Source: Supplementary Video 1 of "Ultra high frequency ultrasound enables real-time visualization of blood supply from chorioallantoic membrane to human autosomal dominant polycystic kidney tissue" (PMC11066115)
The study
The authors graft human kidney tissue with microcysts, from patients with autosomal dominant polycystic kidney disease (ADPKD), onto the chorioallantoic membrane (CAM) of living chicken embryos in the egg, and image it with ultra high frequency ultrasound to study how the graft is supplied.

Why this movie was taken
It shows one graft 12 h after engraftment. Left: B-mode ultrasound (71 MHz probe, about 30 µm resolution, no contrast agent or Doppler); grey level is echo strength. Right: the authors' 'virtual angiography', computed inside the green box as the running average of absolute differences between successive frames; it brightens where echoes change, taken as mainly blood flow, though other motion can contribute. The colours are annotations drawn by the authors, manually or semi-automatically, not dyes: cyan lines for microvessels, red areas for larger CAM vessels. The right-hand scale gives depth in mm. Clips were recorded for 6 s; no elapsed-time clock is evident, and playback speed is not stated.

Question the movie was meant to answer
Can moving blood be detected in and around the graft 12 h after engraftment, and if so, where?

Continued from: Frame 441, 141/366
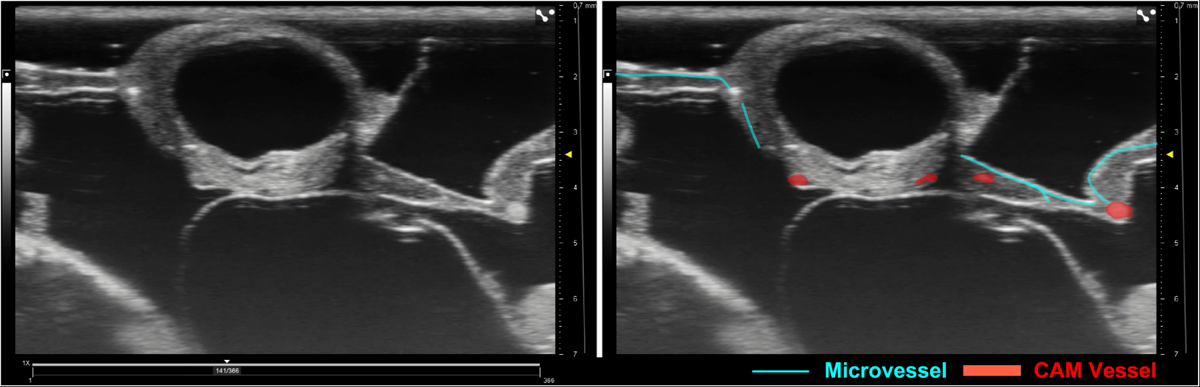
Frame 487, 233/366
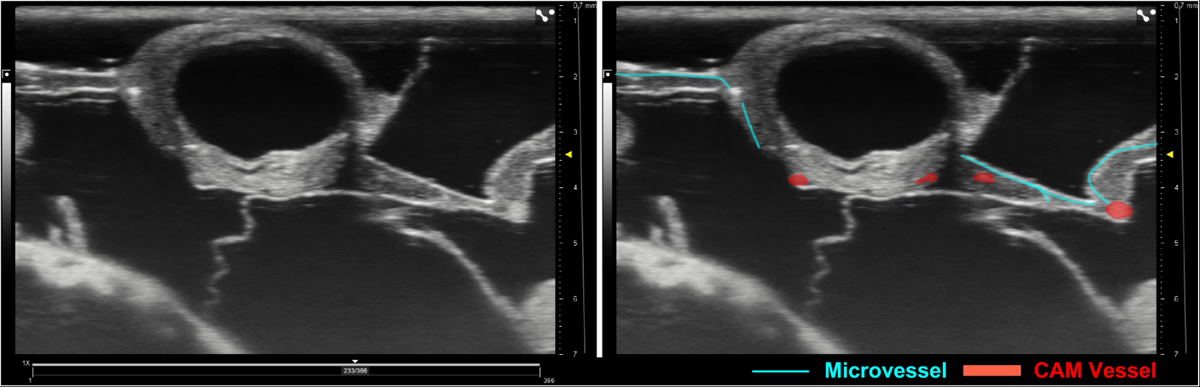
The host and graft do nothing new here, because this is the embryo's first movement replayed, but it refines the order of events. The body only pulses with its small rhythm for about 1.2 s (if 366 frames span 6 s). Its wall then jumps about 0.25 mm toward the graft in under 0.1 s, and over the next 0.2 s its projection shifts roughly 0.5 mm toward the graft, a shorter process beside it comes into view, and the wall becomes thicker and more echogenic. The projection's tip ends hardly higher, so the body probably also slides or rolls through the imaging plane, as muscle contraction could make it do.

The deep membrane follows. Its near limb starts to lean inward just after the wall's jump and crumples about 0.15 s after the body started; its far limb moves inward in the same window. That fits fluid leaving the space under the arch, perhaps pushed out of plane. The order supports the body as the driver, although movement out of plane could hide an earlier cause, so amniotic contraction stays possible.

The graft and its labelled vessels stay in register, so the movement deep to them barely reaches the graft. Flow is not tested again here.

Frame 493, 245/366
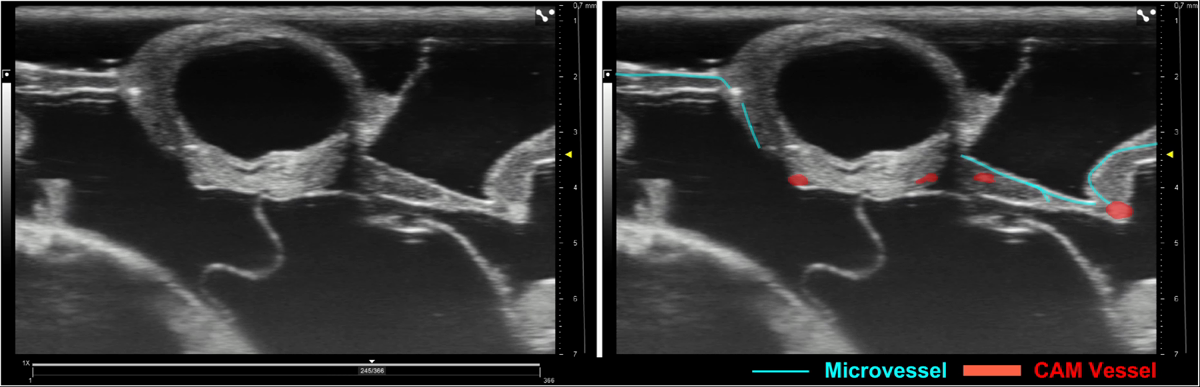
The embryo probably rolls through the imaging plane here as well as lifting. This is a replay of its first movement, so it does not test flow again. Over about 0.2 s (if 366 frames span 6 s), the body wall beneath the projection rises roughly 0.4 mm but the projection's tip only about 0.3 mm. The projection therefore looks shorter as it broadens, as a tilting structure would. The thick echogenic tissue under the wall thins while a deeper flank enters the view, which simple lifting would not explain.

Meanwhile the deep membrane's sharp pleats merge into one smooth loop, and its near limb bulges as much as 1 mm away from the rising body. The far limb bows outward slightly. Fluid pushed ahead of the body could round the membrane this way, whereas amniotic contraction alone would more likely shorten or straighten it, so passive displacement gains some support.

The graft and its labelled vessels stay still, so fluid and slack membrane probably take up the motion before it reaches the graft.

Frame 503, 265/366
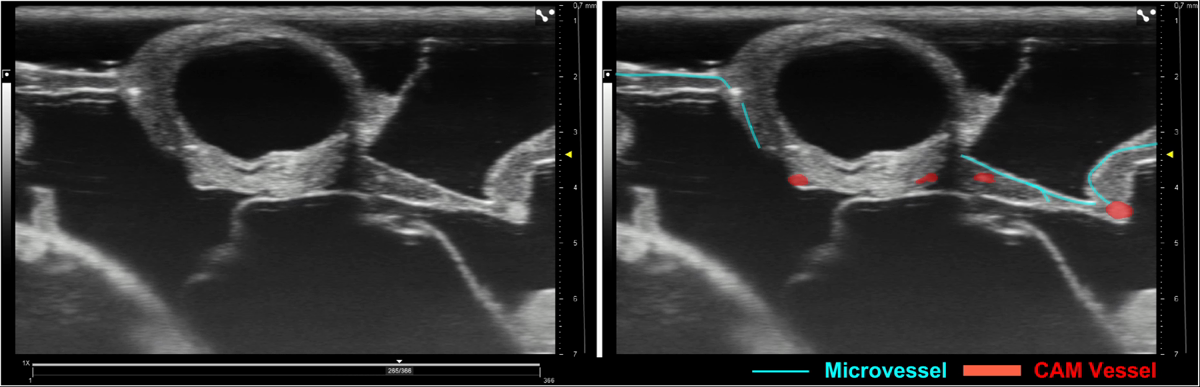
The embryo is already retreating before its fast drop, which could help explain why the deep membrane starts opening early. In this replay of the first movement, the graft-facing edge of the body's projection draws back about 0.2 mm at the start. Over about 0.25 s (if 366 frames span 6 s) the body wall sags 0.1–0.15 mm and its graft-facing slope about 0.2 mm, while the second mass at the membrane's far end begins to sink. The wall then falls another 0.15 mm or so in under 0.1 s and is still falling, as muscle releasing a posture would allow.

Meanwhile the membrane's lower fold briefly splits into two lines, probably because the sheet slants through the thickness of the imaged slice. The fold creeps toward the body, its far end fades, and the loop opens into a slope as the body falls. Since both ends of the membrane give way before it opens, passive tightening is the simpler reading; returning fluid or amniotic tension could still contribute.

The graft and its labelled vessels stay still, and flow is not tested again.

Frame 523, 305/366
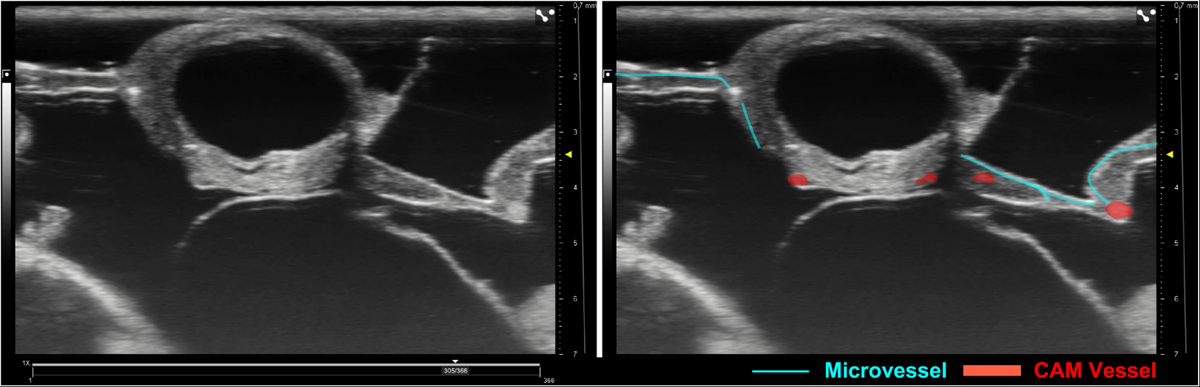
The embryo has finished dropping and then nods its projection toward the graft, which leads into the second movement cycle. This is still a replay. After the body wall and projection fall about 0.2 mm in under 0.1 s (if 366 frames span 6 s), the wall almost stops for about 0.3 s. The projection's tip then leans about 0.4 mm toward the graft, swings back by roughly half, and leans in again, while the wall sinks a further 0.2 mm. The projection's middle follows with a smaller swing, so it tilts rather than slides. It may be a limb or other appendage flexing as the body settles; tilting through the imaging plane remains possible.

The deep membrane re-tenses in two phases. The near limb snaps into an arch with the body's fall, whereas the far limb loses its kinked shoulder and straightens mainly afterward, over about 0.5 s. Wall withdrawal can explain the snap; the later sinking of the wall, slower fluid return or amniotic tension could account for the rest.

The graft and labelled vessels stay still, so this adds nothing about flow.

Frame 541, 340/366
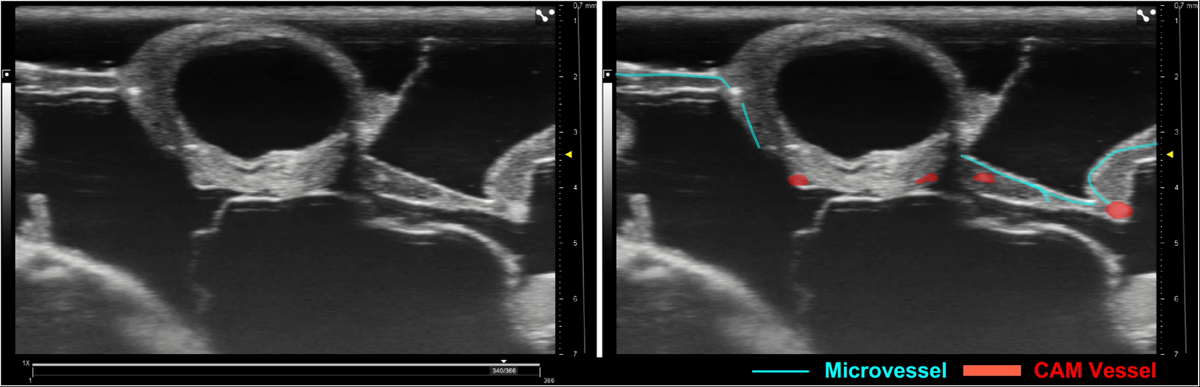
The embryo probably rolls as it lifts in this replay of the second movement, and more of it moves than I had credited. Over about 0.6 s (if 366 frames span 6 s), the projection stops leaning toward the graft, narrows into an upright column and rises about 0.2 mm. The wall's graft-facing slope rises more than the wall under the projection, while a deeper echogenic layer separates beneath it, as a rolling body would look. A second echogenic mass, at the far end of the deep membrane, also rises and broadens. It could be another body part.

The membrane's far limb, which ends at that mass, bows early. The near limb then drops into a vertical curtain and kinks into a step only in the last 0.1 s or so. Local slackening by the second mass could explain this order, which I had tied mainly to the visible body wall; amniotic contraction remains possible.

The graft and labelled vessels stay still, so flow is not retested.

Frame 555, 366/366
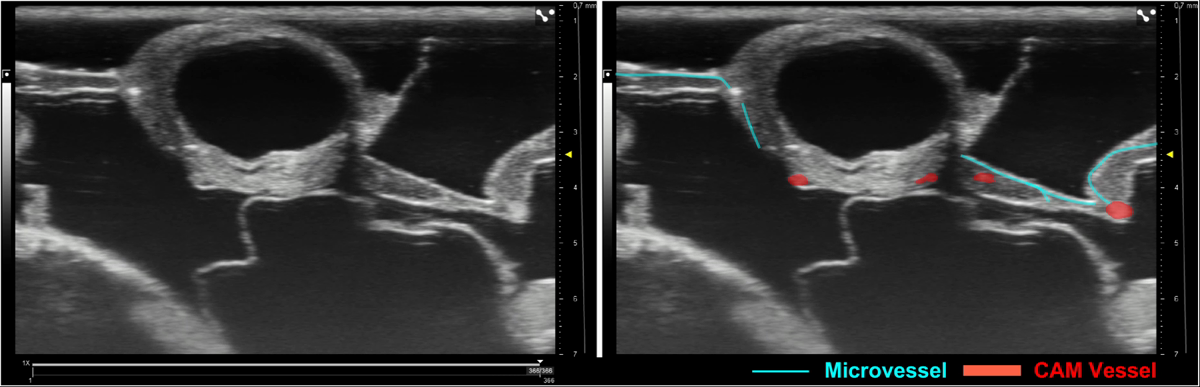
The embryo's last lift probably starts this membrane folding, but the fold keeps growing after the lift slows. In this replay, the body wall rises about 0.15 mm within roughly 0.15 s (if 366 frames span 6 s), then creeps up only about 0.1 mm more over the last 0.3 s. During the fast rise, the inner corner of the membrane's small step pushes about 0.4 mm inward under the arch, while its outer corner opens out. The step thus joins a bend already present lower on the limb to form one large S. Afterward the lower bend stays put while the inner corner drops about 0.4 mm and moves another 0.4 mm inward, sharpening the S into an angular fold.

Since the fold descends as the body edges upward, the body is not simply carrying it. Displaced fluid pushing the slack sheet inward, then settling, would explain both phases; amniotic contraction could contribute.

The graft and labelled vessels stay still. The clip ends with flow supported at the graft's margins and adjoining CAM, but not shown in the deep wall or cyst; vessel origin remains unresolved.

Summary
A human ADPKD kidney graft, cut off from its own circulation, sits on the chick CAM, whose vessels are perfused by the embryonic heart. The rounded structure, probably graft around a fluid-filled cyst, held its shape and position throughout.

Times assume 366 frames span 6 s. In the quiet opening, the deep mass (probably the embryo's body) and the deep membrane rock about 3.5 times a second, probably the heartbeat. By about 2.4 s, echoes kept fluctuating along one flank of the graft, at both corners of its base and in the adjoining CAM, probably because red cells were moving there. From about 3.6 s the embryo shifted, lifted and dropped, then went through a second cycle from about 4.5 s to the end. The deep membrane buckled just after the body moved, re-tensed near 4.5 s and buckled again, probably because displaced fluid slackened it, although amniotic contraction may contribute. The marginal signals kept their places.

Later passes replayed this clip. The authors' tracings identified four larger CAM vessels, CAM microvessels on both sides and one flank microvessel, but tested flow no further.

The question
Partly. Moving blood is probably detectable at 12 h in the CAM beside the graft, at both corners of its base and along one flank, just inside or along its outer edge. The live map at 145/366 shows these sources while tissue only pulses slightly. At the flank and basal spots the echo pattern is largely replaced within about 0.03 s, whereas the graft wall and central base keep theirs, so tissue pulsation is a poor explanation. Because the map behaves as an average over the whole clip, its persistence at 237, 273, 348 and 366/366 is weak evidence. Stronger is that the echo image itself fluctuates as much at these sites at the end as at the start, despite embryo movement. Annotated frames such as 247/366 locate the sources, but their map is frozen, so they are not independent evidence.

The deep wall and cyst show no convincing flow, although slow capillary flow could be missed. Motion contrast without Doppler or contrast agent gives no flow direction or speed, and cannot separate host from human vessels.

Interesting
The flank microvessel stops about 0.7 mm from the nearest basal vessel, and the central base, roughly 0.75 mm thick, has no marked vessel. Its core may be hypoxic, or fed by undetected or out-of-plane vessels. I am moderately sure of the gap in this plane. Three-dimensional contrast ultrasound, pimonidazole staining and species-specific endothelial markers would test supply and vessel origin.

The embryo's body swings through more than half a millimetre while the graft base shifts by only about 0.02 mm. Fluid and slack membrane may shield early vascular connections from shear. The stillness is clear; the protection is a guess. Tracking graft strain and perfusion with and without neuromuscular blockade would test it, and membrane folding that continued under blockade would favour amniotic contraction.

The lumen, about 3 mm wide, is large for a microcyst, and it stays echo-poor with an unchanged outline. It may be an intact cyst, or a space enclosed during grafting. I am unsure. Histology for a human tubular epithelial lining, plus serial volume measurements, would distinguish these and show whether fluid secretion continues.

